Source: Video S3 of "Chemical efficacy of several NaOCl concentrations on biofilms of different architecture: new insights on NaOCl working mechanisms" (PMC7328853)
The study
The authors grow two-species oral biofilms (Streptococcus oralis J22 and Actinomyces naeslundii T14V-J1) of different architecture on saliva-coated hydroxyapatite discs, and test how buffer or 2, 5 and 10% sodium hypochlorite (NaOCl), a root canal irrigant, acts on them.

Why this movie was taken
It is one of four recordings (buffer, 2, 5 and 10%) made to watch the irrigant act in real time; this one is 5% NaOCl. A four-day biofilm from a constant depth film fermenter, which gives a dense architecture, sits on its disc in a parallel plate flow chamber. NaOCl enters at 3.33 mL per min, flowing from right to left. The single greyscale panel is an optical coherence tomography view from the side; there is no stain, and brightness is the optical signal. Field of view 4.5 mm; the scale bars at lower right are too small to read. The recording covers 60 s, played at 2x speed; no clock is printed.

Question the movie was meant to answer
What, if anything, happens to the biofilm while 5% NaOCl flows over it, when, and at what depth?

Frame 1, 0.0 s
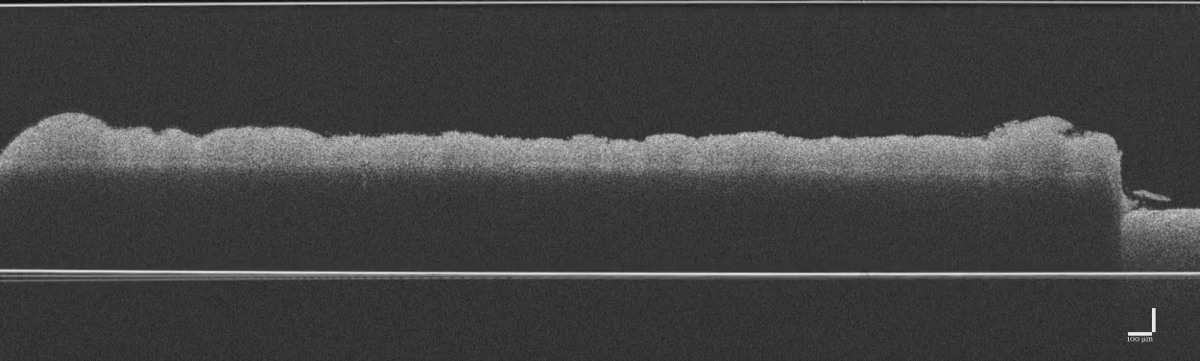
Two oral bacteria, Streptococcus oralis and Actinomyces naeslundii, have built a dense community on a saliva-coated hydroxyapatite disc that stands in for mineralised tooth. Both are known as early plaque colonisers: they bind the salivary film and each other, and embed themselves in a matrix of polysaccharide, protein and extracellular DNA. The fermenter's repeated scraping probably compacted this one further. Such a matrix holds cells against flow and lets solutes in mainly by diffusion.

Hypochlorite is a strong oxidant that attacks proteins and other organic material, and is consumed as it reacts. The experiment therefore sets its inward diffusion and reaction against the biofilm's density, while flow can carry away loosened material.

For now the biofilm looks intact: it covers the disc as a continuous, evenly scattering layer with a lumpy top, thicker mounds near both ends, and no visible gaps or bubbles. A loose-looking flap sits beside the step at the upstream edge. The fluid above is clear, so no detached material is evident. The signal fades below the layer through attenuation, and the biofilm–disc boundary is indistinct, so the band's full depth cannot safely be read as biofilm thickness. Nothing here shows whether NaOCl has arrived.

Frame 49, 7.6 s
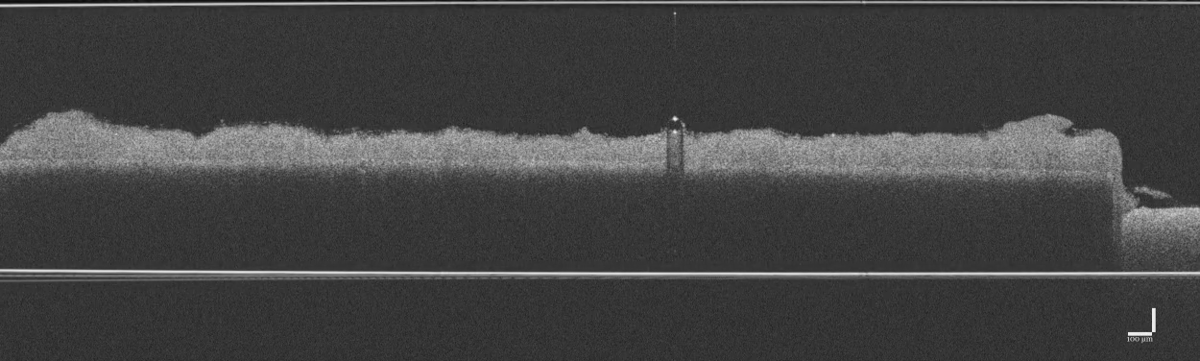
The hypochlorite has very probably arrived and is attacking the top of the biofilm first, where fresh oxidant meets matrix and cells. Wisps loosen behind the upstream mound and further downstream. A folded sheet then crosses the fluid above the downstream end, trailing a thread toward the biofilm, and is gone in a fraction of a second. Its origin is not seen, but it shows that flow now carries coherent pieces, presumably after oxidation weakened the matrix. In the companion buffer recording, at the same flow rate, the surface keeps its shape and no bubbles form, so flow alone is an unlikely cause.

The surface left behind is fuzzier. Notches beside the downstream mound fill in, and the layer thickens by about 6% on average, suggesting swelling or loosened material rather than simple erosion. A bubble has also appeared mid-disc, growing from a narrow shadow at the same spot; it is probably reaction gas, which NaOCl forms with biofilm organic matter (PMC9325035). The dark strip beneath it is optical shadow, not lost biofilm.

Deeper down, the layer persists. A basal line shows more clearly, perhaps because the material above scatters less, so chemical change there cannot be excluded.

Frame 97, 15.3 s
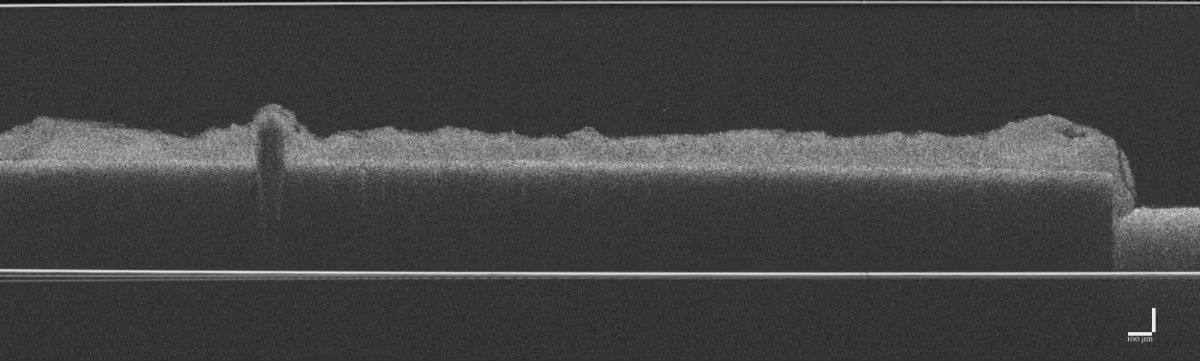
The oxidation now appears to work inside the biofilm as well as at its top. Towards the downstream end, a small dark pocket opens roughly halfway down the layer; within about three seconds it widens, its visible top climbs, and the material above is lifted into a dome. It is most likely gas from hypochlorite reacting with organic matter, so oxidant has probably penetrated at least that far. The roof stretches without tearing, so the matrix there is still cohesive and traps the gas. Shadowing hides the pocket's floor.

The earlier mid-disc bubble swells, then lifts off into the fluid towing a fine thread, so escaping gas pulls some surface matrix with it. Unbroken biofilm lies where it sat, supporting the shadow reading.

Elsewhere the biofilm deforms more than it erodes. The downstream mound sinks and its crest shifts downstream, as softened, viscous matrix would under flow. At the upstream edge a detached sheet tumbles in from upstream and sweeps over the mound; threads tie it briefly to the loose flap, which is hauled upright and then pressed against the disc's edge. The notch nearby is roofed over. The basal line sharpens along most of the disc, and the layer remains attached.

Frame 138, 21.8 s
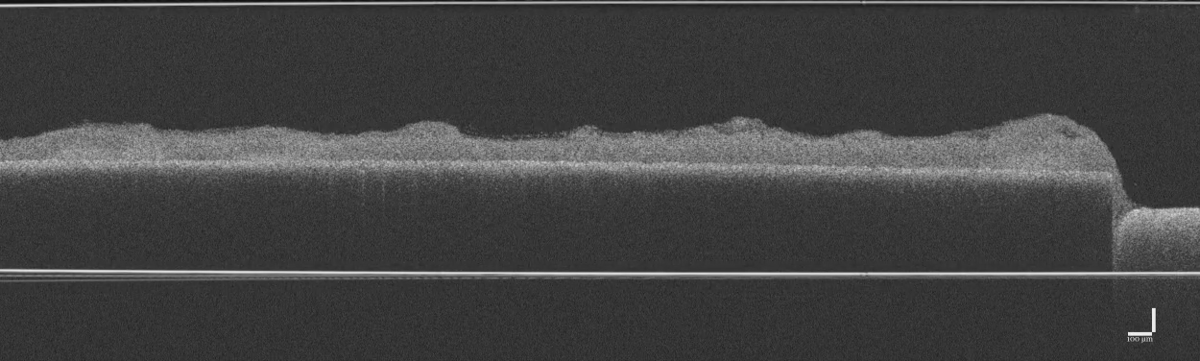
The gas pocket grows into a bubble and escapes, showing that bubbling can tear open the biofilm's upper layer. Its roof stretches into a thin shell with wisps trailing downstream; at 17.3 s the bubble is already up near the chamber ceiling, leaving a torn flap that settles back within a second over small cavities. Unbroken biofilm lies beneath. The bubble had worked upward from within the layer until it sat about level with the surface, so it does not show gas production only at the top. Its cavity looks shallower than it was, because light crosses gas faster than water.

At the upstream edge, the loose flap slides up the mound's flank, drapes over its crest, then tilts and is carried off downstream as a coherent fragment. The mound keeps its former height, so it has lost a passing piece rather than its own top.

The remaining surface becomes more wavy. One mid-disc crest creeps downstream while a neighbouring bump stays put, and a further lump forms upstream and moves toward it, suggesting unevenly softened, viscous matrix, although swelling or material moving through the imaged plane could contribute. The basal line remains continuous, with no visible detachment from the disc.

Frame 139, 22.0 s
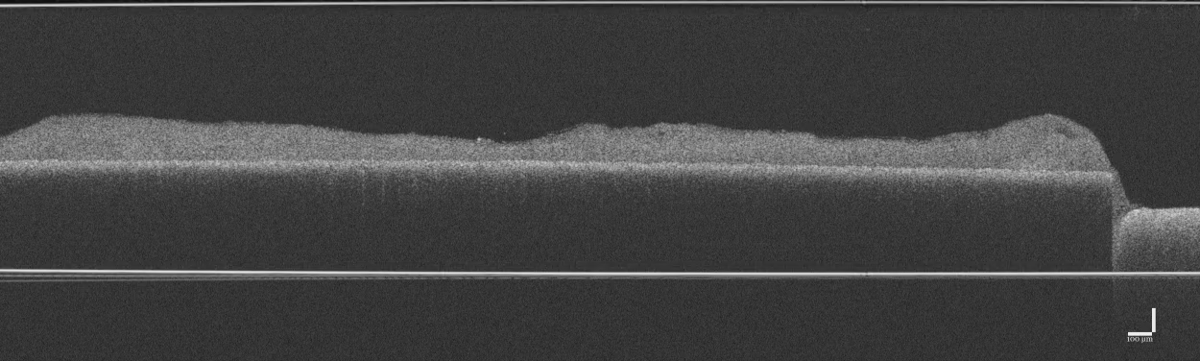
The biofilm looks abruptly different, almost certainly because part of the recording is missing here rather than because it lurched in a fraction of a second. The upstream mound's flow-facing flank is suddenly set back by about 20 µm, and the fine optical texture of the disc surface and the mound, which normally persists between frames, changes at the same instant. Judged by how fast these were changing just before, the gap is probably some 2–6 s, so later times understate the exposure.

Within that hidden interval the mid-disc crests vanish or merge, leaving a trough with a few bright specks at its surface, perhaps tiny gas bubbles or fragments. The stretch just downstream of the mid-disc has thinned by about a fifth, while the downstream mound and its flank have thickened, the mound by about a third. The upstream mound keeps its height.

Loss beside gain, with almost no change in the layer's mean thickness, fits redistribution downstream more than removal, as softened matrix creeping under flow would give, although swelling or material entering from outside the imaged plane could add to it. The view is unchanged, and the biofilm remains on the disc with no gap at its base.

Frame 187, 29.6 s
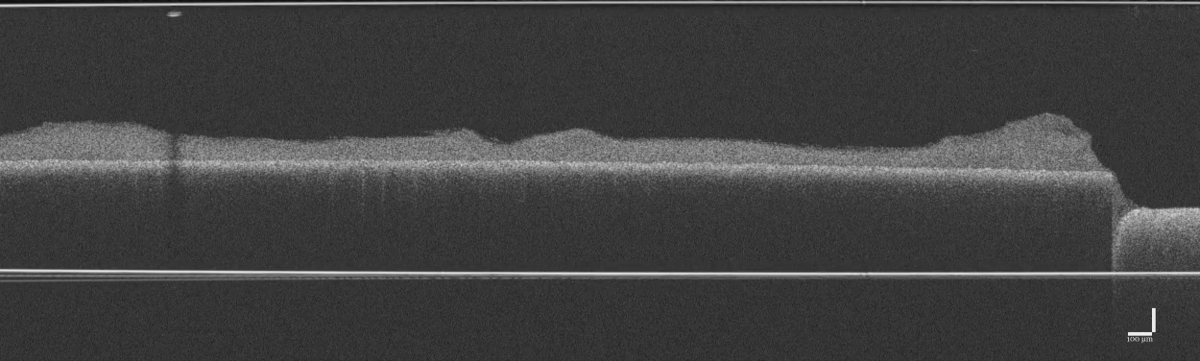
The softened upper biofilm now leaves the disc, so redistribution gives way to real loss. A ragged lump rises just downstream of the mid-disc swell, slides downstream at roughly 0.7 mm per second and flattens against the downstream mound. A separate thin sheet with a rolled trailing edge follows within half a second, rides over that mound, lifts away from it and is gone. Flow probably drags oxidised matrix into rolls and folds until its remaining links fail. By the end the layer is about a fifth thinner on average, with most of the thinning on both sides of the swell, although compaction or dissolution of matrix may contribute.

The swell itself broadens, flattens, then shows two crests with a new notch, so loosened material keeps moving downstream. The upstream mound holds its height, but its flow-facing flank roughens and retreats by some 45 µm at mid-height, steadily and without visible fragments, as dissolution or fine erosion from the exposed face would do.

The dark stripe through the downstream biofilm is shadow from a probable gas bubble lodged against the chamber ceiling, not a channel. Elsewhere the basal line stays continuous: apart from that flank, loss is confined to the upper layer.

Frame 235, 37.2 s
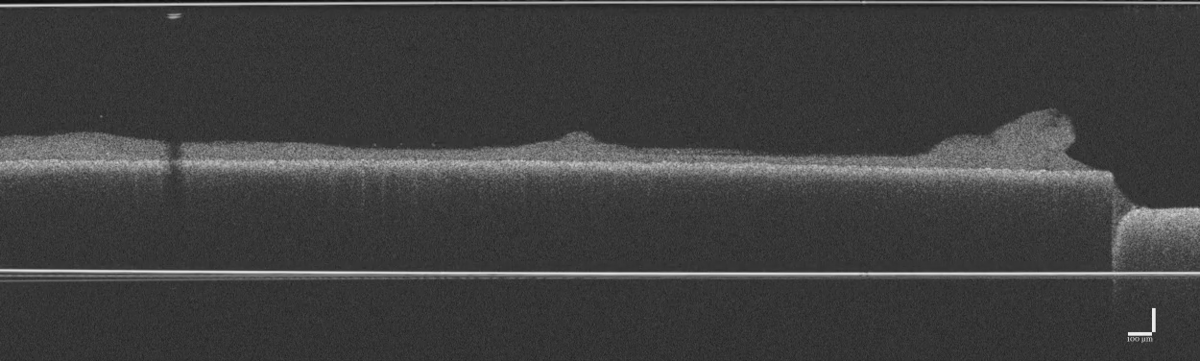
The biofilm now comes off in layers: softened material slides along the disc and peels away while a thinner, apparently cohesive layer stays attached. The downstream of the two mid-disc crests travels as a lump to the flank of the downstream mound and flattens there in about two seconds, leaving thinner biofilm behind it. Next, a low step of material from the stretch behind the upstream mound creeps downstream and merges with the stationary mid-disc crest. From the crest's far side a thin sheet then lifts, with a rolled trailing edge, and crosses the downstream mound in about a second. Upper material probably passes over the crest while the crest itself holds, so attachment is uneven. Fine strands parallel to the disc now appear just upstream of this crest, perhaps the next layer delaminating.

A tiny bright spot with a narrow shadow sits for about a second and a half on the upstream mound's shoulder, probably a gas bubble, so the reaction continues there. The mound is no longer simply resisting: its flow-facing flank becomes undercut, leaving an overhanging lobe. The downstream mound sinks. The basal line remains continuous, so the disc has not been visibly stripped bare.

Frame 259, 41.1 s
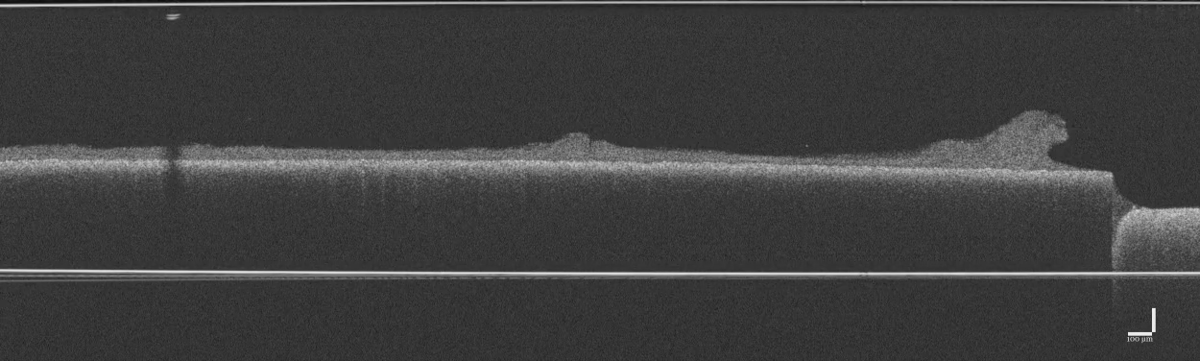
The softened upper biofilm keeps flowing along the disc, now as a gradual creep without visible tearing. The downstream mound's crest shifts downstream and sinks over about a second, then the mound settles into a low, nearly even layer, losing roughly half its height above the basal line. Only small specks appear in the fluid, so this material probably slid out of view along the surface, although gradual dissolution or fine erosion could also thin it.

The parallel strands just upstream of the mid-disc crest vanish within about a second, while biofilm thickens against that side of the crest. This supports the idea that a loosened layer slid, and the stationary crest now probably acts as an anchored obstacle, catching it. The upstream mound also yields: its overhanging lobe leans downstream and its undercut deepens by about 70 µm, yet its base holds. A thin layer above the continuous basal line persists, so cohesion or attachment near the disc still outlasts that of the upper biofilm.

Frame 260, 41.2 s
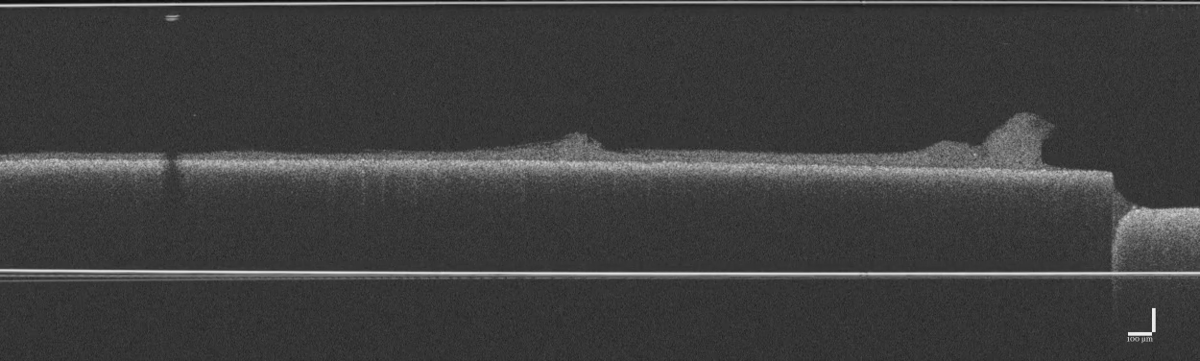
The biofilm changes abruptly along the whole disc, probably because part of the recording is missing here too. Downstream of the mid-disc crest, the upper layer is suddenly about half as thick, down to a narrow band above the basal line, while the upstream mound loses part of its overhanging lobe and its flow-facing side retreats. A notch now separates this mound from its lower downstream shoulder. Between shoulder and crest, by contrast, the thin layer becomes slightly thicker and more even, so softened material probably slid in from upstream as well as being lost.

Several separate regions changing between neighbouring frames is hard to explain by one mechanical failure. At the rates at which the downstream layer and the mound's flank were receding just before, these losses would need some 2–6 s. The mid-disc crest, probable ceiling bubble and basal line keep their places, so the view is the same. Whatever the elapsed time, the basal layer and the mound's narrowed base remain attached.

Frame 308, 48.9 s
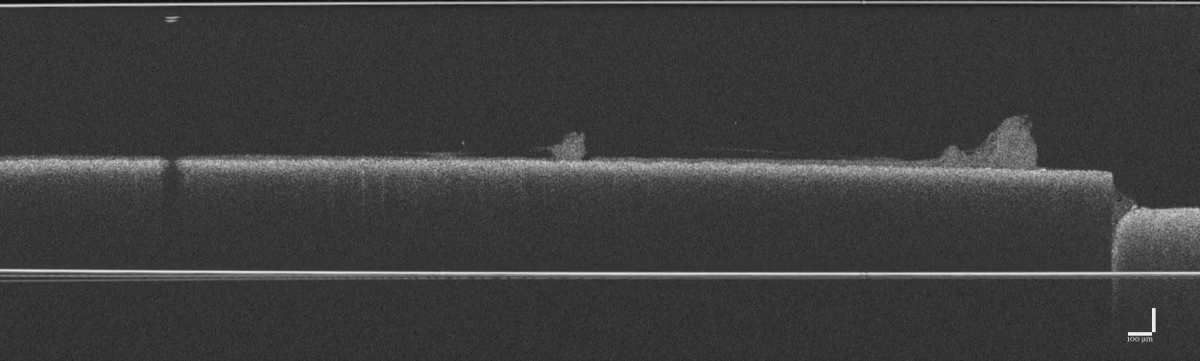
The thin layer I called a resistant base now disappears over most of the disc, so its apparent resistance was only a delay. Around the mid-disc crest, the matrix first draws away beneath a fine skin, which tents over both flanks and then breaks free. Further downstream, a small ragged patch bunches up and is shed within about two seconds. The layer upstream of the crest thins nearest the crest first. The skin's remnant stays as a strand above it, its free end receding against the flow while the strand fades.

Most of this loss takes a few seconds, with only specks in the fluid and no lasting pile-up at the crest. Apart from the shed patch, it therefore fits dissolution or fine erosion in place better than sliding, probably as hypochlorite breaks down matrix and cells. The skin may be a less soluble residue.

The crest survives as a steep, isolated stump, and the upstream mound keeps almost all its height while its overhang and downstream shoulder shrink. Greater thickness or density probably protects them. The basal line is probably the disc surface, so any very thin residual biofilm could be hidden in its glare.

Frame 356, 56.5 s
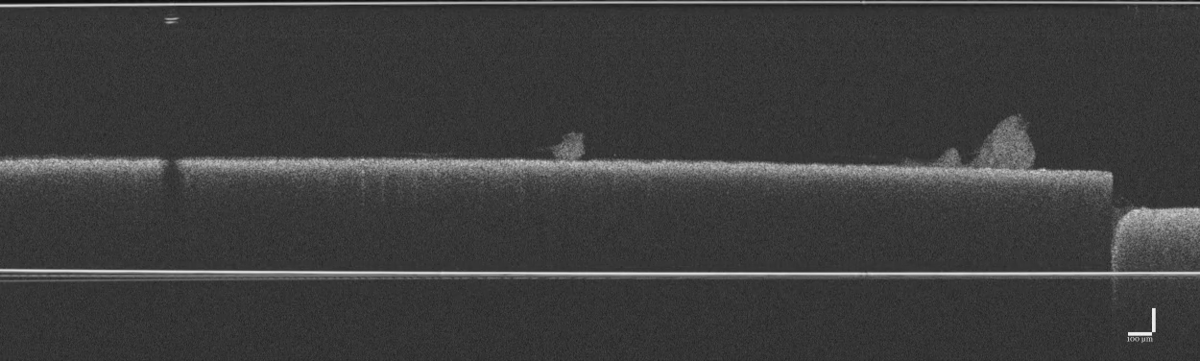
The remaining thin biofilm continues to disappear in place, with the thinnest material going first. Its edge retreats against the flow, from the mid-disc stump toward the upstream mound, until only a short tapered tail remains behind the mound's downstream shoulder. Sliding would carry that edge downstream, so this supports dissolution or fine erosion as hypochlorite breaks down matrix and cells. The suspended strands fade too, and no large pieces pass through the fluid.

The saddle joining the mound to its shoulder thins down to the disc line, leaving the shoulder a separate remnant. The wedge of material in the corner at the foot of the disc's edge also shrinks to faint threads, so that recess gives little lasting protection.

The mound and mid-disc stump scarcely lose height and stay in position. Their greater thickness, and perhaps density, probably makes oxidant take longer to reach their cores and bases, though brightness cannot show whether the bacteria inside are alive. Change is now slow and local, mostly because little thin biofilm is left to remove.

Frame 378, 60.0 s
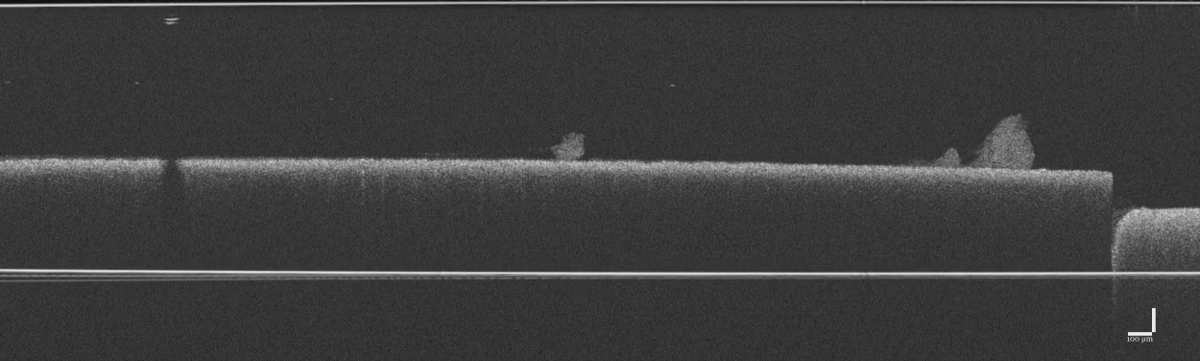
The remaining biofilm is nearly unchanged: only the tapered tail behind the upstream mound's shoulder keeps thinning toward the disc line, while the mound, shoulder and mid-disc stump hold their positions and almost their full heights. Fresh NaOCl presumably still flows past, so the reaction probably continues at their exposed surfaces, too slowly to resolve over a few seconds. Isolated specks in the fluid, each seen only briefly, may be fine debris or tiny gas bubbles; no large piece detaches.

My emphasis on thickness was too simple, because the downstream mound also began thick yet slid and disappeared. Local density, cohesion or attachment probably matters too.

Within this recording, removal therefore works from the top down, through tearing and sliding, then loss in place, and reaches the disc line over most of its length but not everywhere. A very thin film could remain in the disc's glare, and survival of bacteria in the remnants is unknown.

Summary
Streptococcus oralis and Actinomyces naeslundii form a compact biofilm on the disc, held by a matrix that resists flow and slows solute entry. Hypochlorite oxidises organic material and is consumed as it reacts, so the attack probably moves inward from the exposed surface. At 0 s the layer is continuous. By 7.6 s its top loosens, sheds wisps, swells slightly and forms a probable gas bubble. From about 12 s a gas pocket opens roughly halfway down the layer, domes it and escapes at 17.3 s, leaving a torn flap; a loose flap from the disc's edge is swept over the upstream mound and away. Softened material then creeps downstream in waves. Between 24 and 36 s lumps and rolled sheets slide over the downstream end and leave, and the downstream mound then creeps and sinks. Abrupt changes at 22.0 and 41.2 s are almost certainly and probably missing recording, respectively. After 41.2 s the thin basal layer disappears largely in place, consistent with dissolution or fine erosion. At 60.0 s the upstream mound, its separated shoulder and the mid-disc stump remain, showing that resistance is local.

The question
The movie largely answers the question. The biofilm is disrupted while 5% NaOCl flows: the surface changes by 7.6 s, mean thickness in this plane is still near its starting value at 21.8 s, falls to a little over half by 37.2 s and to roughly an eighth by 60.0 s. Visible loss starts at the top, but gas forms within the layer by about 12 s, and loss reaches the disc line over most of its length between 41.2 and 56.5 s; the 60.0 s frame shows the exceptions. In the companion buffer recording at the same flow the biofilm keeps its shape and forms no bubbles, so the effect is very probably due to NaOCl, with flow carrying weakened material away; each condition is one sample. Other work on these two species also found more removal and more bubbles with 5% than with 2% NaOCl (PMC9325035). How deep the oxidant itself penetrates is not measured, any thin film in the disc's glare would be missed, the cuts make rates and total exposure uncertain, and brightness cannot report killing.

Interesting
1. The biofilm creeps, rolls and sheds sheets before its base dissolves (15–41.2 s). Oxidation may turn a cohesive matrix into a viscous one, as proposed for these biofilms (PMC9325035). I am fairly sure of the deformation, less of its cause. Rheometry during exposure, with buffer and flow-stopped controls, would test it.

2. Small remnants outlast their neighbours, although the initially thick downstream mound vanishes. Local density, species composition or anchorage may protect them; the pattern is clear in this one plane, its cause a guess. Volumetric OCT, followed by species-specific FISH and viability staining of remnants, would test it.

3. A fine skin lifts and briefly outlasts the matrix beneath it (about 41–49 s), and a domed roof earlier stretches into a thin shell before its gas bubble escapes. A less soluble, perhaps polysaccharide-rich fraction could form such skins. I am moderately sure of the late skin, unsure of its composition and whether the two structures are related. Matrix staining, or pretreatment with glucanase, DNase or protease, would test it.

